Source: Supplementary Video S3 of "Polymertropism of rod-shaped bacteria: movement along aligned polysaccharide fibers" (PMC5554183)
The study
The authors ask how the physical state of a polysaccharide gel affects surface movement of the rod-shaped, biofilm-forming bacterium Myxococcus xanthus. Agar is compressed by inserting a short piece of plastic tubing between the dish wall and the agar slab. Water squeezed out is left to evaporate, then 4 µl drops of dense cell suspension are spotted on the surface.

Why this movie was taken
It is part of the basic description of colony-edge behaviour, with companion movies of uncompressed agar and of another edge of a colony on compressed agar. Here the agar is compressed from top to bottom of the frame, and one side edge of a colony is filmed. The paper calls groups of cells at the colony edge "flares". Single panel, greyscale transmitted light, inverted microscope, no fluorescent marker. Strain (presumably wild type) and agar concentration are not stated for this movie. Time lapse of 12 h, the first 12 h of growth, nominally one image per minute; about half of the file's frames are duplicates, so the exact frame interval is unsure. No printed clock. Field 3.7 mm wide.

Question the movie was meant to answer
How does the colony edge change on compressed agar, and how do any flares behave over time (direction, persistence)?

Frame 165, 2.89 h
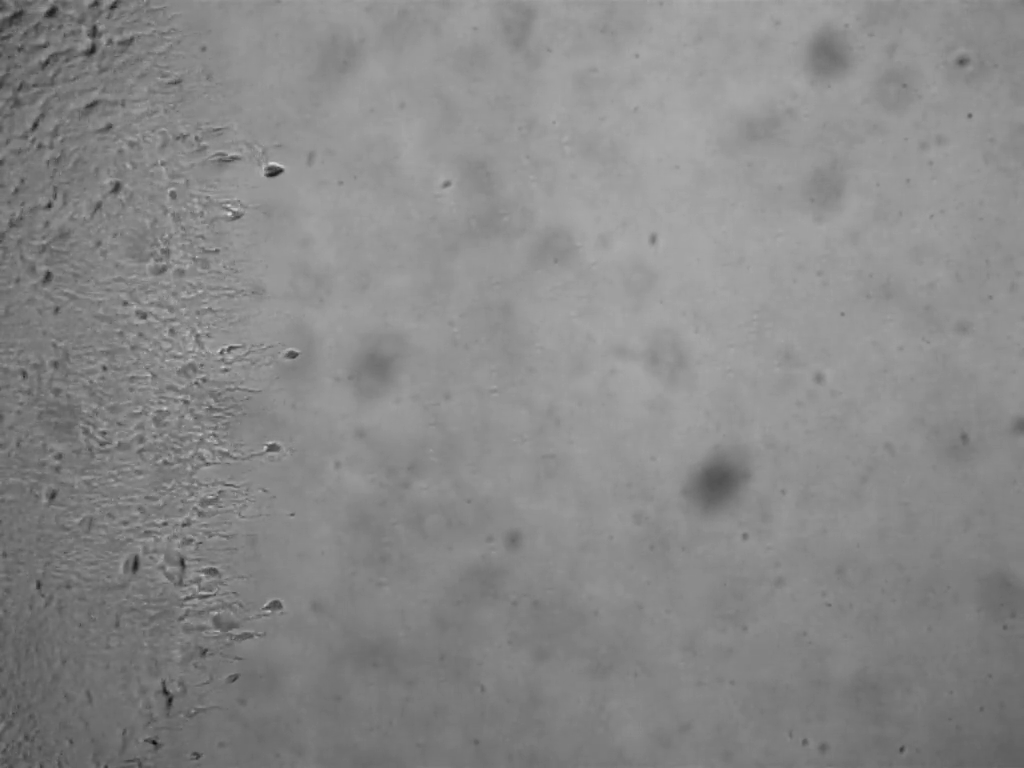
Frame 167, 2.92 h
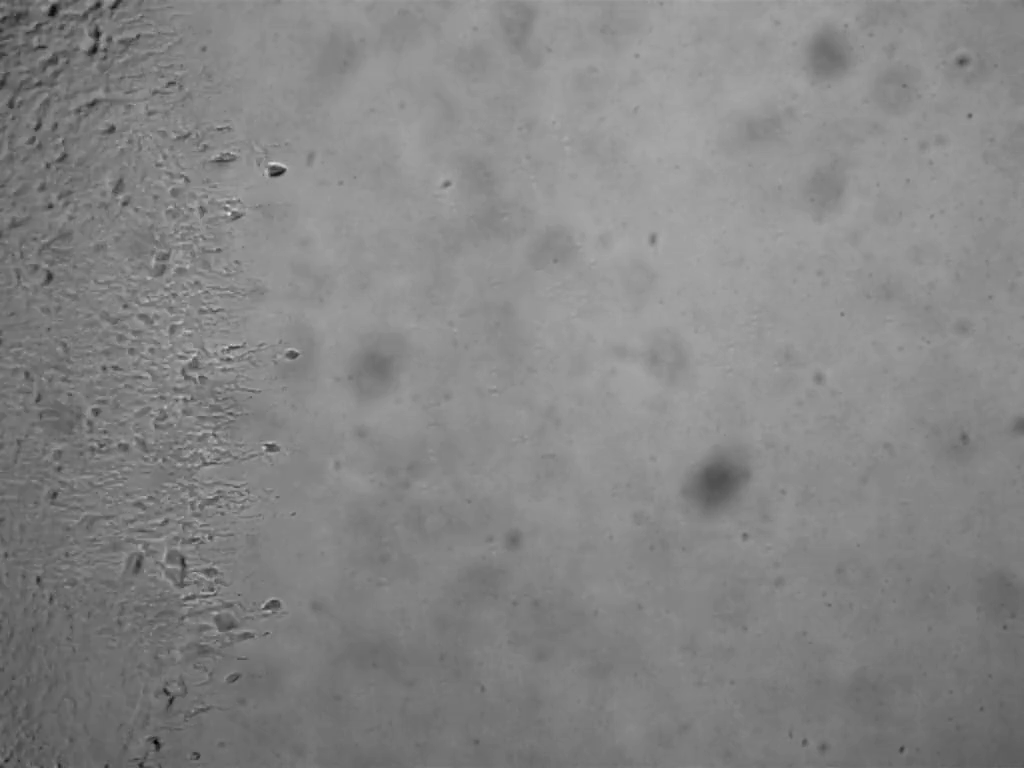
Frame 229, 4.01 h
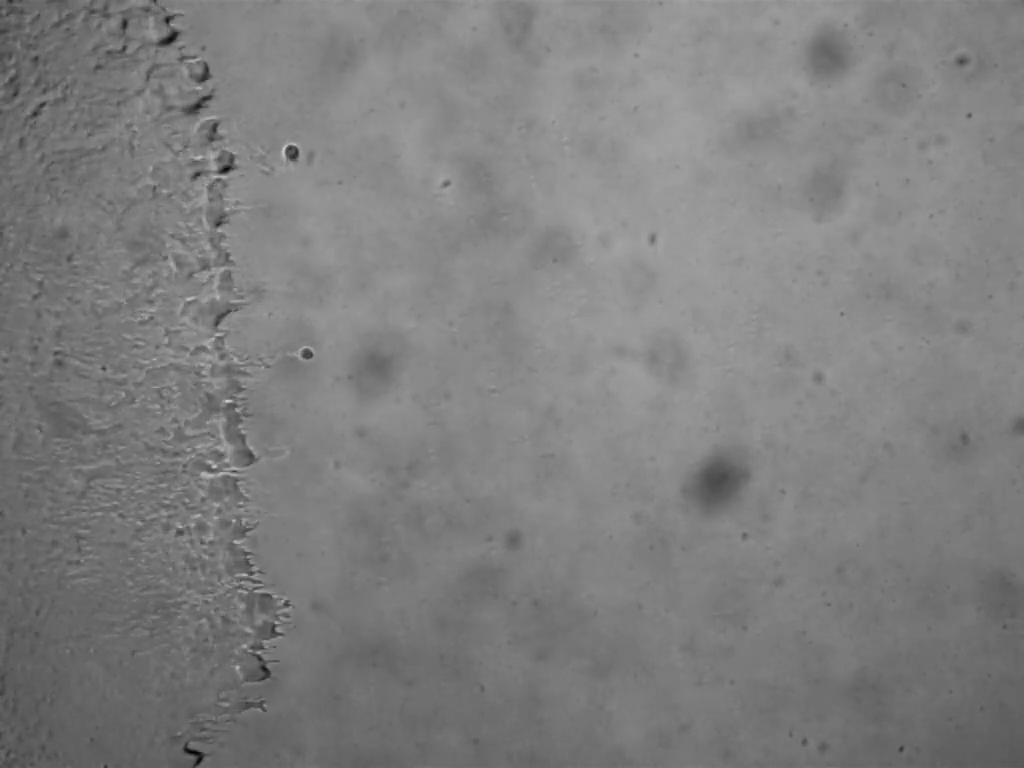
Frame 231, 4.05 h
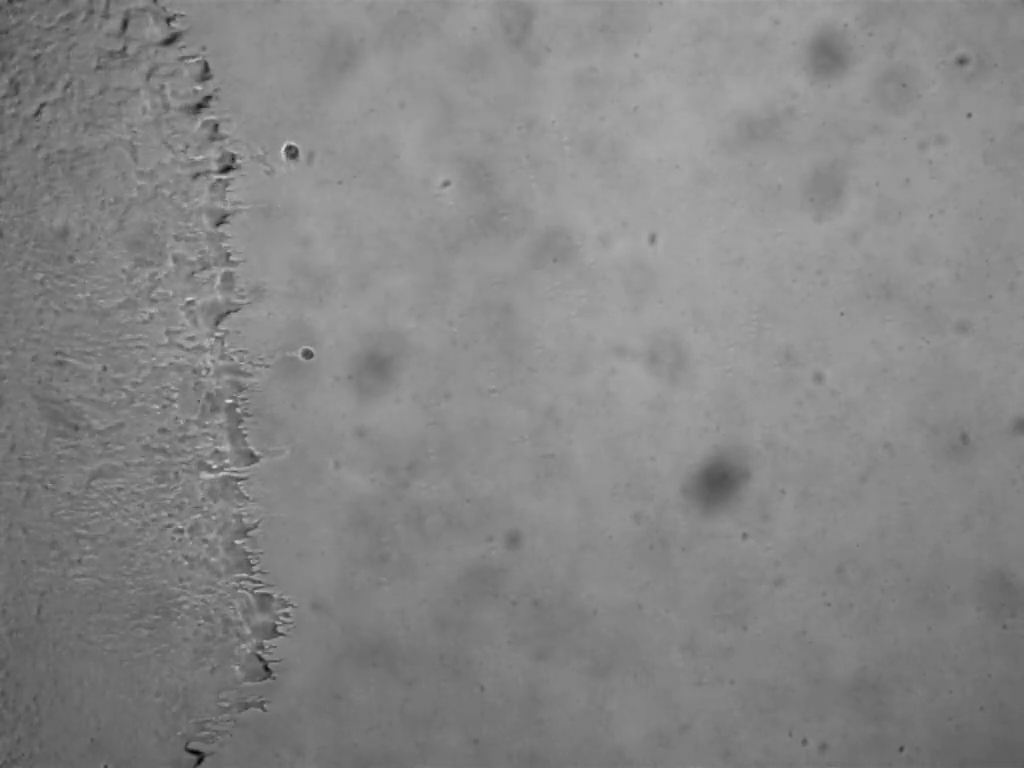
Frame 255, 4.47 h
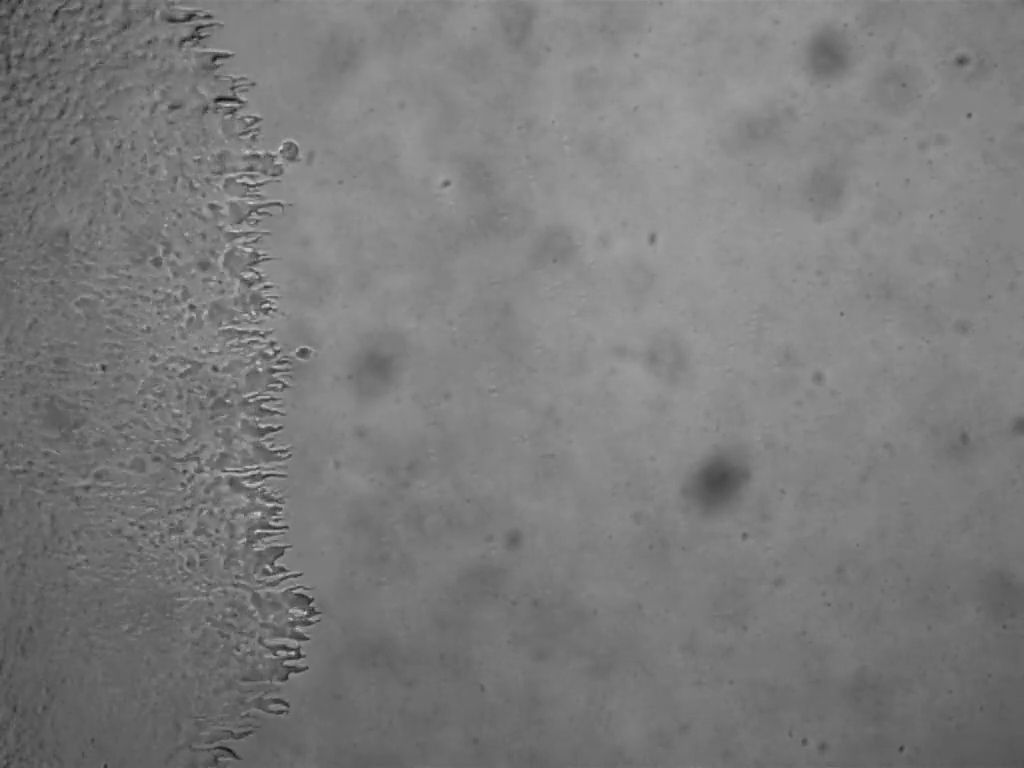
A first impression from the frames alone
A transient bead-like rim replaces the early fringe. Seen: from about 3.1 to 3.8 h rounded clumps move outward, line up along the margin and fuse into an almost continuous beaded ridge with smooth outlines, while the layer behind flattens. The ridge lies along the compression axis although small spikes still cross it. This stage is not in the background. Inference: cells may travel out and jam at the boundary, or a thick wet cell mass may behave like liquid with a pinned edge. The smooth outlines leave both open.

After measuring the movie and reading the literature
A brief beaded rim at a bacterial colony's edge
In one film of a bacterial colony on squeezed agar, about three and a half hours after spotting, thick rounded clumps merge into a nearly continuous rim along most of the edge, and within an hour that rim has moved outward and given way to a comb of finger-like groups; why it forms is untested.

The rim is real, but only its appearance is established, and in one colony. No test here settles its cause: that would need height, labelled cells, motility mutants and controlled humidity.

From about 3.1 h, rounded clumps behind the margin merge; by 3.8 h they form a smooth, nearly continuous beaded line. Clump coverage of the upper and middle margin rises from 0.48 to 0.90, then falls to 0.69 by 4.5 h, while a band inside stays at 0.38-0.57. The layer behind smooths out. Drift and focus do not explain it. The fringe is not fully replaced: isolated clumps stay ahead until overtaken.

Two tests went against stronger claims. First, jamming needs clumps to slow at the edge. With independent windows, clumps inside outran the edge in 10 of 13 columns while the rim assembled, borderline evidence, but in 7 of 13 before, and 4 of 12 and 4 of 13 afterwards. My earlier, sharper figures used overlapping windows. Second, if beads turned into flares, bead positions should predict flare positions. They did not at any of five later frames; at frame 255, 2 of 9 flare tips lay on bead-rich rows, with 39% expected. The same measure did follow beads over time (r = 0.91 and 0.52). So the rim gives way to flares as a front, not bead by bead.

What remains is outward clump motion at about 1.3-1.6 µm/min just inside the upper and middle edge and a continuous track from inside, through the rim, into the flare front. I infer a thick, cohesive second front that gathers at the margin and then advances. A liquid-like mass stalled by the old contact line remains a serious rival: the middle sector stays by the line for about 34 min, though the lower-flank rim forms 310-375 µm beyond it and the upper sector does not halt.

The transient rim appears in none of the three other movies. Uncompressed S2 has a related, lasting lumpy rim; S1 has separate clumps; compressed S4 has none. Compression thus seems neither needed for a lumpy rim nor enough, but each condition is one colony.

The source text read, Figures 1, 2 and 5, Supplementary Figure S1 and the supplement captions do not mention it. A lag followed by a sharp dense front is known (PMC4928896), as are dense edge clusters (PMC2230681). I found no description of this rim in a limited search; it is probably a minor transient of swarm onset.

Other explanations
1. Liquid-like cell mass held at a legacy contact line (coffee-ring deposit or dent). For: rounded outlines, sideways merging, the rim beginning along the old drop circle over the upper and middle margin, a 34 min stay in the middle sector. Against: the lower-flank rim is about 310-375 µm outside the circle; the upper sector does not halt. Likelihood 0.28 as main cause, and it may act together with the best reading.

2. Drying or wetting event. For: clouding at 1.0-1.3 h shows changing moisture. Against: it ended about 2 h before the rim; background steady at 3-4 h. No humidity record. Likelihood 0.12.

3. Compression-specific effect. Against: uncompressed S2 has a related rim and compressed S4 none. For: the transient, continuous form is seen only in this compressed colony. One colony per condition, so not excluded. Likelihood 0.08.

4. Early starvation-type aggregation. Against: clumps disperse into an advancing front; nutrient medium. Likelihood 0.05.

5. Focus or frame artefact: 0.02.

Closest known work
Nearest: PMC4928896 (opened): M. xanthus expansion has a slow lag, then a travelling front with a sharp density rise. Same: late dense front after a slow start. Left as new: a brief, beaded, nearly continuous rim at 3-4 h, in one colony.

PMC2230681 (opened): dense clusters at swarm edges, multilayered peninsula tips, 1.6 µm/min expansion. Different: steady state; its simulation skips early transients.

PMC8570273 (opened): 25 h one-minute edge movies; edges measured every 5 h, flares typically later. No 3-4 h rim in the passages read; its movies were not viewed and may contain one.

PMC12368150 (opened): traffic-jam idea for starving aggregates, not supported by its own data. Different: starvation.

PMC11754464 (opened): layer formation and droplet-like aggregates. Different: starvation, cell scale.

PMC7310880 (opened): surfactant polysaccharide and peripheral EPS; no rim in passages read.

PMC4183962 and PMC5316993: search results only.

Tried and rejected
Each bead becomes a flare: came out negative at all five later frames, while the bead-bead control was positive.

Strong slowing (jam) at the old edge: first seen with overlapping windows, reduced to 10 of 13 columns in one window and not in three others with non-overlapping windows. Narrowed.

Hard pinning along the whole original edge: contradicted on the lower flank and upper sector.

Drift, focus and frame jumps: rejected.

Full retraction of the fringe: not supported.

Row coverage in S2 (0.90 already at frame 121) and S4 after frame 150 (peak on static debris) are uninformative. A check returned nothing and was replaced by a check.

